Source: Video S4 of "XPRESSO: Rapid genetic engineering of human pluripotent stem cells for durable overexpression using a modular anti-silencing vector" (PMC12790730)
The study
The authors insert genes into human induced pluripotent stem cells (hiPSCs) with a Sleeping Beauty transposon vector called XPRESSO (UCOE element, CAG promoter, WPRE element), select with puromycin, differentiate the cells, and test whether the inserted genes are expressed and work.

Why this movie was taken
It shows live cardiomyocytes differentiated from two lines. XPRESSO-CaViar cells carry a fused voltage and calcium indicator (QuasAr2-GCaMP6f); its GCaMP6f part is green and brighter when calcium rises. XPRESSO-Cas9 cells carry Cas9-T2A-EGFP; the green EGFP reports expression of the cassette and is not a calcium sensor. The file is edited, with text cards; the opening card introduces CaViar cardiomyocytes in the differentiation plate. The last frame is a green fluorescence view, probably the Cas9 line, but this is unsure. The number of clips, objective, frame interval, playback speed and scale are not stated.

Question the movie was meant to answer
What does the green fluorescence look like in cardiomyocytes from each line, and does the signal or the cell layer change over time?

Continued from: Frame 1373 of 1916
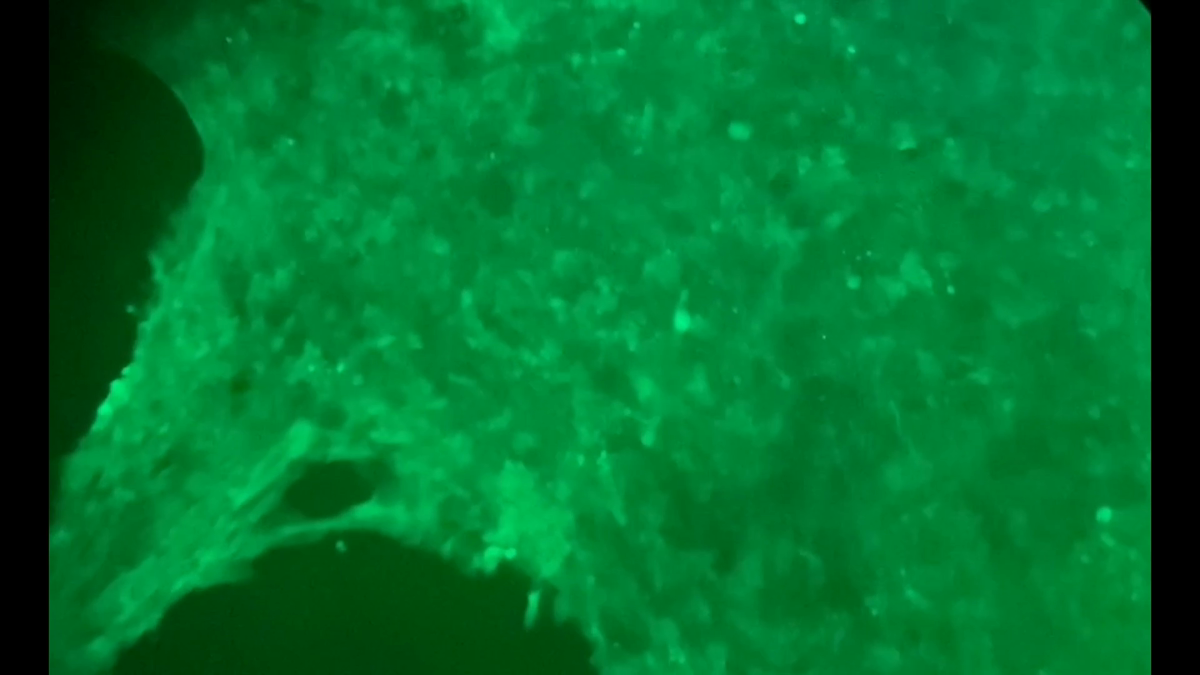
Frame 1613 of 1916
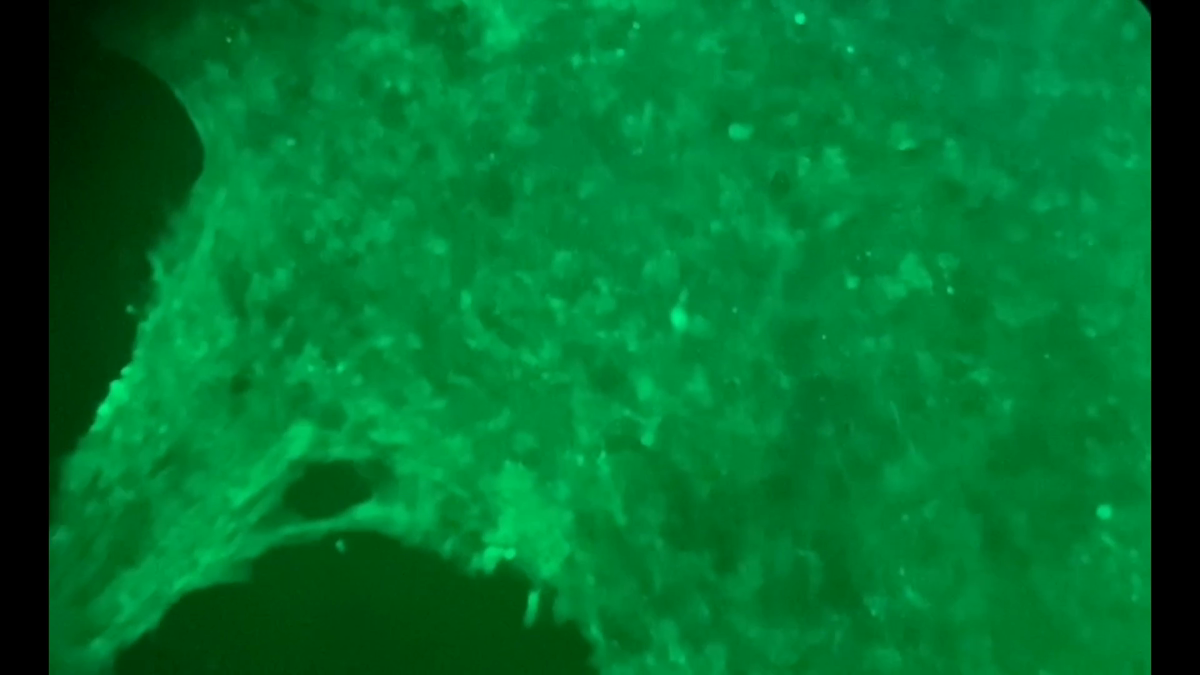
The Cas9 sheet beats five more times, still once every 48 frames, so the culture keeps a steady rhythm; no beat is skipped or added. The same anchored regions resist each pull: the bridge and the far gap's border stay almost still while the rounded border bulges into its gap and the cells behind it slide the same way.

The two halves of the beat differ. The pulling stroke takes about 7 to 9 frames at any one place, whereas the return takes about 16 to 22 and slows toward its end. Known cardiac mechanics offers reasons: cross-bridges engage quickly once calcium rises, but relaxation waits for SERCA and the sodium-calcium exchanger to clear calcium and for the stretched tissue to recoil. Real durations remain unknown because the playback speed is not given.

Relaxation spreads in the same order as contraction. The rounded border is halfway back about 9 to 16 frames before most interior cells, and the far side returns last. A region pulled early is thus released early, as expected if each region's own contraction starts and ends in turn.

EGFP stays lit throughout, and bright cells keep their glow as they move, consistent with lasting cassette expression. The bright round cell goes on creeping past its neighbours by less than a pixel-scale step per beat, so it is probably only loosely held.

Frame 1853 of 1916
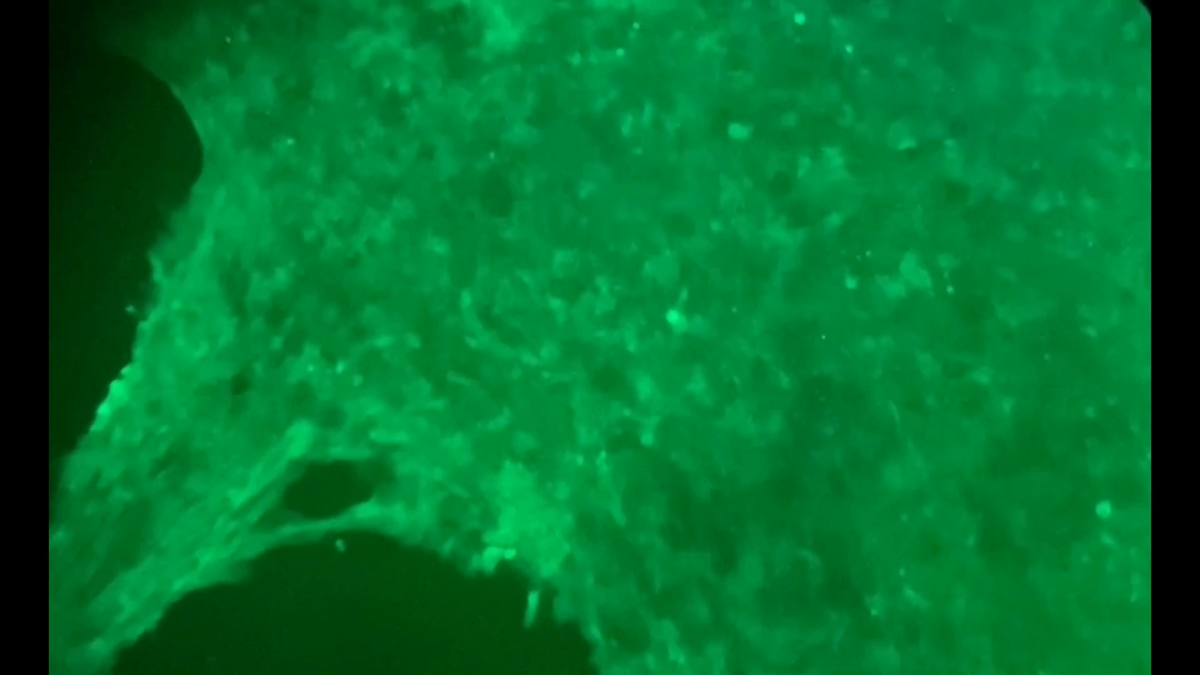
The Cas9 sheet contracts another five times at the same 48-frame spacing, so its rhythm has not drifted since it came into view. The movements are not one clip repeated, because slow changes in cell position continue underneath them. Such regularity fits one dominant pacemaker or a strongly coupled group; outside pacing is not mentioned but cannot be excluded.

The sheet still does not move as one. The rounded border leads, neighbouring and central tissue follow, and the bright cell far from the gaps lags the border by about 15 frames in both contraction and recoil. Displacement does not fade with distance: cells at the far side move at least as far as those in the middle. A passive tug through compliant tissue should usually weaken as it spreads, so this favours an excitation wave that makes each region contract in turn. It is not proof, since anchoring and stiffness differ across the sheet and the pull may originate beyond the field. This contrasts with the separately timed CaViar clusters and would fit continuous tissue giving excitation an unbroken path.

EGFP persists through every contraction and recovery, with only a slight overall dimming that bleaching could explain, so the movement does not depend on any change in reporter signal. The bright round cell has now crept by about its own width relative to its neighbours.

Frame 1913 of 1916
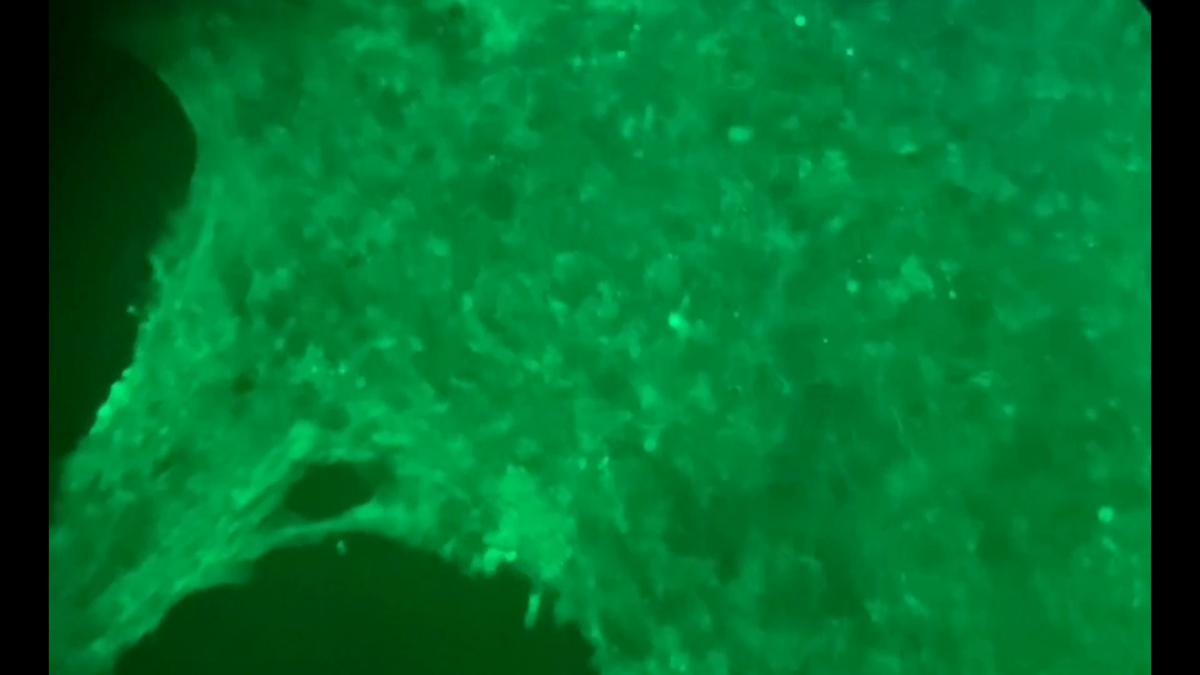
The Cas9 sheet completes another beat and starts the next, making 16 full beats in the clip, all 48 frames apart. The rounded border pushes into its gap within about 16 frames, takes longer to recoil, pauses briefly and begins bulging again. The true rate depends on the unstated playback speed.

The order of movement can be followed directly here. The border is already close to its full displacement before the central tissue makes its main shift, and the bright cell at the far side shifts later still, when the border is already returning. At the end the border is moving again while the central and far cells are still at rest. This staggered start, repeated as the next pull begins, fits excitation entering near the rounded border, or beyond it, and spreading through coupled cardiomyocytes; delayed pulling through compliant tissue remains possible because nothing here reports voltage or calcium.

EGFP stays lit through contraction, recoil and pause. It supports lasting cassette expression in a beating culture, in contrast to the CaViar clusters' flashes, but does not test Cas9 cutting.

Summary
Cardiomyocytes couple electrical excitation to contraction through calcium: channels and stores raise it, myofilaments shorten, and pumps and exchangers clear it. That mechanism is known from other work; the movie shows its calcium signal in one line and its mechanical result in the other. At frame 337 the CaViar culture had no visible flashes, and resting GCaMP6f was indistinguishable from background. From about frame 373 until the clip ended near 795, two clusters and a faint edge patch fired repeated calcium transients without the surrounding glow following. Within the two clusters the signal spread from one side to the other as a wave, and all three kept different rhythms. The Cas9 sheet appeared by frame 1133 with EGFP across nearly all its tissue, far above the cell-free gaps. Through frame 1913 it beat 16 times, once every 48 frames, with a quick pull and slower recoil, while the bridge and the border of the gap beyond it barely moved. Cardiomyocytes probably pulled on elastic tissue held at anchored edges. Movement began at the rounded border and reached the far side about 15 frames later. True rates are unknown because playback speed is not stated.

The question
The movie answers this clearly in kind, but only partly in number. CaViar fluorescence is local and intermittent: clusters unlit at frame 337 rise to about three times their resting brightness and go dark again, the larger one every 120 to 136 frames and the smaller every 132 to 148. Cas9-line EGFP is widespread and uneven, and stays lit from frame 1133 to 1913 while the layer beats; tissue followed as it moves changes brightness by only about 2% per beat. This supports working GCaMP6f in some CaViar clusters and lasting cassette expression in the Cas9 culture. The movie does not measure calcium concentration, expression level, the fraction of cardiomyocytes, QuasAr2 voltage signal or Cas9 cutting, and has no control without the transgene.

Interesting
The smaller CaViar cluster trailed the larger by about 25, then 41, then 53 frames, and the edge patch fired faster than either. Separate pacemakers with little coupling explain this best. I am fairly confident, though only three or four beats per cluster were filmed. Longer recording with QuasAr2 imaging, and pacing one cluster to see whether the other follows, would test it.

The larger CaViar cluster usually started its wave in a narrow arm, but once in its main body. Several of its cells may compete as pacemaker. Confidence is moderate, since the wave might enter from cells outside the focal plane. QuasAr2 imaging at full rate would show where depolarisation begins.

In the Cas9 sheet, contraction and relaxation both swept from the rounded border to the far side without weakening. A spreading excitation wave is likelier than delayed passive pulling, but pulling from outside the field could contribute. Motion tracking alongside a red calcium dye, repeated with a myosin inhibitor, would show whether excitation itself spreads in that order.

Elongated cells align along the narrow bridge between gaps, which barely moves. The bridge may be a tension-bearing anchor, perhaps rich in stromal cells. I am fairly sure of the alignment, less of its cause. Laser cutting would test tension through recoil; staining for troponin T, vimentin and paxillin would identify the cells and their adhesions.

